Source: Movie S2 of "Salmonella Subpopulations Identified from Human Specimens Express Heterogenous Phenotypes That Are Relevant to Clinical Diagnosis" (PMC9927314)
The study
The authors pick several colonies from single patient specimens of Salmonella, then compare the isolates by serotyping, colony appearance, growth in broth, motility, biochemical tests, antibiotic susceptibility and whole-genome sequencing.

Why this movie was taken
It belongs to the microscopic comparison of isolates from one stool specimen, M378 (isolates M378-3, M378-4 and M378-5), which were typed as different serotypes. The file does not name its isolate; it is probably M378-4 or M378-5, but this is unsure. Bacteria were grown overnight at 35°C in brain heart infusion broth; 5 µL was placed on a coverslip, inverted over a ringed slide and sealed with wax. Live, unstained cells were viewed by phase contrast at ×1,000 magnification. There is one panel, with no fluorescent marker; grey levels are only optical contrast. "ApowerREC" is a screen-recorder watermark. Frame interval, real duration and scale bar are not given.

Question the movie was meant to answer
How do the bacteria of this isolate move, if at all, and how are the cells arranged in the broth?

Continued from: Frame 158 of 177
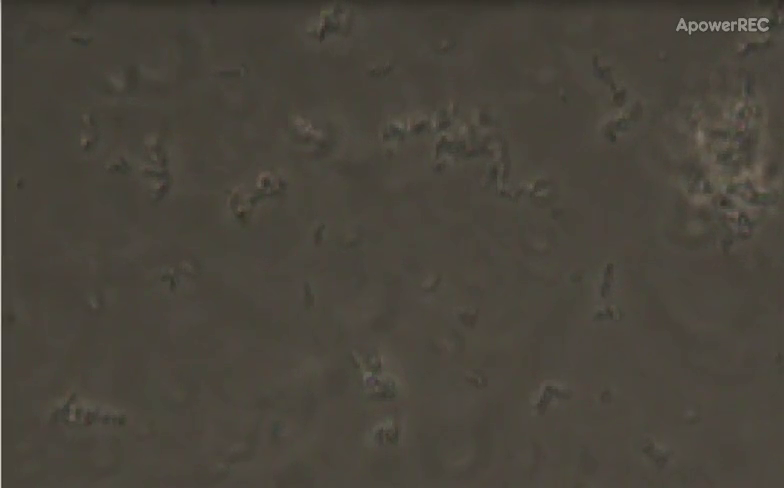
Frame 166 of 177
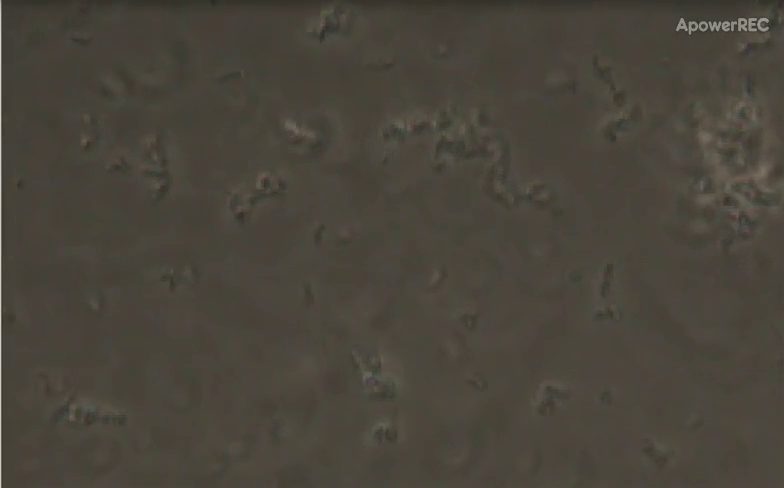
The clumps stay bound while their free parts bend, and loose cells mainly turn or change depth. The long branched group's near right-angled kink relaxes into a rounder curve, yet the far end stays joined; bending that eases in this way supports flexible links better than progressive breakage. Its defocused neighbour, recently a slanted bar, keeps turning nearly in place and shows a brighter end, again moving as one unit.

At the lower left clump, a slanted rod appears beside one end within a single step, just after another rod had been lost beneath the opposite side. It may be that same cell having passed under the clump without sticking, or a different one rising into focus; the crossing itself is not visible. It then dims without travelling far, and attachment is not shown. A flat rod near the upper edge tips to a slight slant nearly in place.

The large aggregate and the upright rod with its short piece scarcely change. No rod makes a sustained journey in this interval, so such travel is occasional and not the rule in this population.

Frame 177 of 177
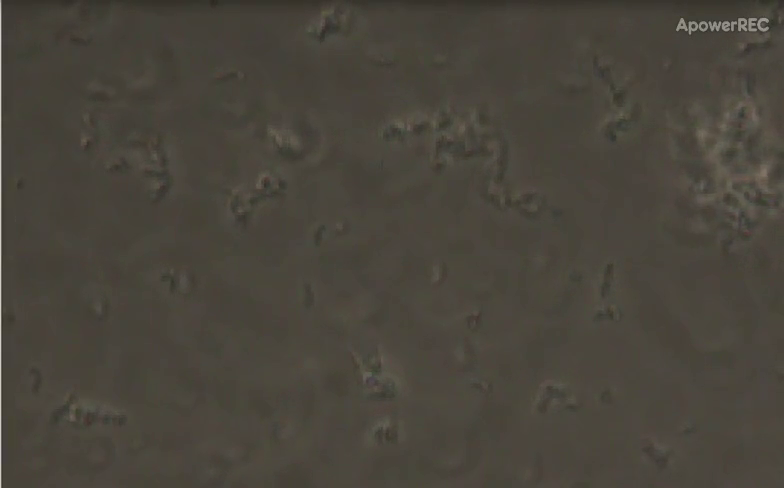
The population ends as it began: firmly clumped, with free parts bending and most loose cells turning in place. The long branched group's outer arm keeps its bend while its far end settles into a lower, more compact hook, still joined. At a small angled group toward the lower margin, a separate-looking rod comes into view beneath its arms and swings outward to lie nearly flat, still touching; it may be a member on a loose hinge or a cell passing underneath.

Beside the lower left clump, the slanted rod sharpens into a dark, curved cell and ends about a cell length off with a clear gap, so it is better read as a free cell than a peripheral member.

Over the whole movie, this isolate occurs mainly as bent or branching groups with flexible, durable links, plus some loose rods. Most rods never make headway, in sharp contrast to the paper's other movie, where separate rods swim in all directions. Yet one small cell travelled about fourteen body lengths on a persistent course, so effective swimming looks rare here and not absent. Whether sticky envelopes or incomplete daughter separation hold the cells together remains unknown.

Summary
*Salmonella* normally swims by bundling several rotating flagella, while its outer envelope helps determine whether neighbours stick. In this overnight culture, cohesion dominates. From frame 1, many rods sit in bent or branching groups and one tangled aggregate, alongside loose single cells. The aggregate and most smaller groups keep their places through frame 177, so many probably rest on or stick to the glass.

The groups flex and turn without breaking. The long branched group's outer arm droops at its tip by frame 88, straightens by frame 135 and kinks nearly at a right angle by frame 158. The middle clump pivots as one unit by about 40 degrees (frames 56–113) and then partly back. A defocused body comes down onto the knobbed cluster and stays with it (frames 26–62), a probable case of joining. A piece probably leaves the large aggregate at frames 70–72 and drifts, tumbling, to the lower edge by frame 143.

Most rods turn, tilt or stay put, but one small cell leaves the knobbed cluster at frame 92 and travels about fourteen body lengths to the branched group's far end by frame 129. A similar rod emerges there at frame 138 and goes five lengths farther in a straight line. Times are frame numbers only.

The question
The arrangement is clear: cells occur mainly as irregular, branching clumps with some loose rods, as frames 1, 88 and 177 all show.

Motility is poor in the population but probably not zero. About 3% of the tracked objects here move more than 20 pixels, about one and a half cell lengths, in ten distinct frames. In the paper's other movie (S1), whose isolate is also not named, about 80% do so, as separate rods heading in all directions. The long journey of frames 92–129 keeps its heading from step to step, which diffusion cannot do at any frame interval. A second rod moves the opposite way during part of it, so one shared current does not explain it. Slow swimming is the likeliest cause; uneven local flow is not excluded. Without a frame interval, speed cannot be measured, and many frames only repeat the one before, so apparent pauses mean little. Clumped or glass-bound cells could carry working flagella. The result describes this drop and cannot identify the isolate.

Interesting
1. The groups bend and pivot yet stay joined (frames 56–177). Branches suggest adhesion between cell sides or ends, because incomplete division alone should give mostly unbranched chains. A *Salmonella* mutant with shortened O-antigen clumps quickly and also swims poorly [PMC12136496], so one envelope defect could explain both traits here. In a common reference strain the rough, matrix-rich colony form appears at 28 °C and not at 37 °C [PMC11271444], which makes ordinary curli or cellulose expression a weaker candidate at 35 °C. Confidence is high for flexible links and low for their cause. Lipopolysaccharide gels, membrane stains for unfinished septa and curli or cellulose mutants would test this.

2. Contact has mixed outcomes. A defocused body appears to join the knobbed cluster (frames 26–62), while one rod slides beneath the middle clump and leaves (frames 102–130). Cells may differ in surface adhesion, or need a particular contact. Confidence is low, because depth is unknown. Mixing differently labelled cultures, with three-dimensional imaging, would show whether clumps recruit cells.

3. A single persistent traveller among nearly still cells (frames 92–129, and probably 138–146) suggests a rare motile minority, or a population whose flagella are disabled mainly by clumping. Confidence is moderate that the motion is directed, and low for flagellar drive. Timed tracking of live, killed and proton-uncoupler-treated cells, with flagellin staining, would distinguish propulsion from flow.

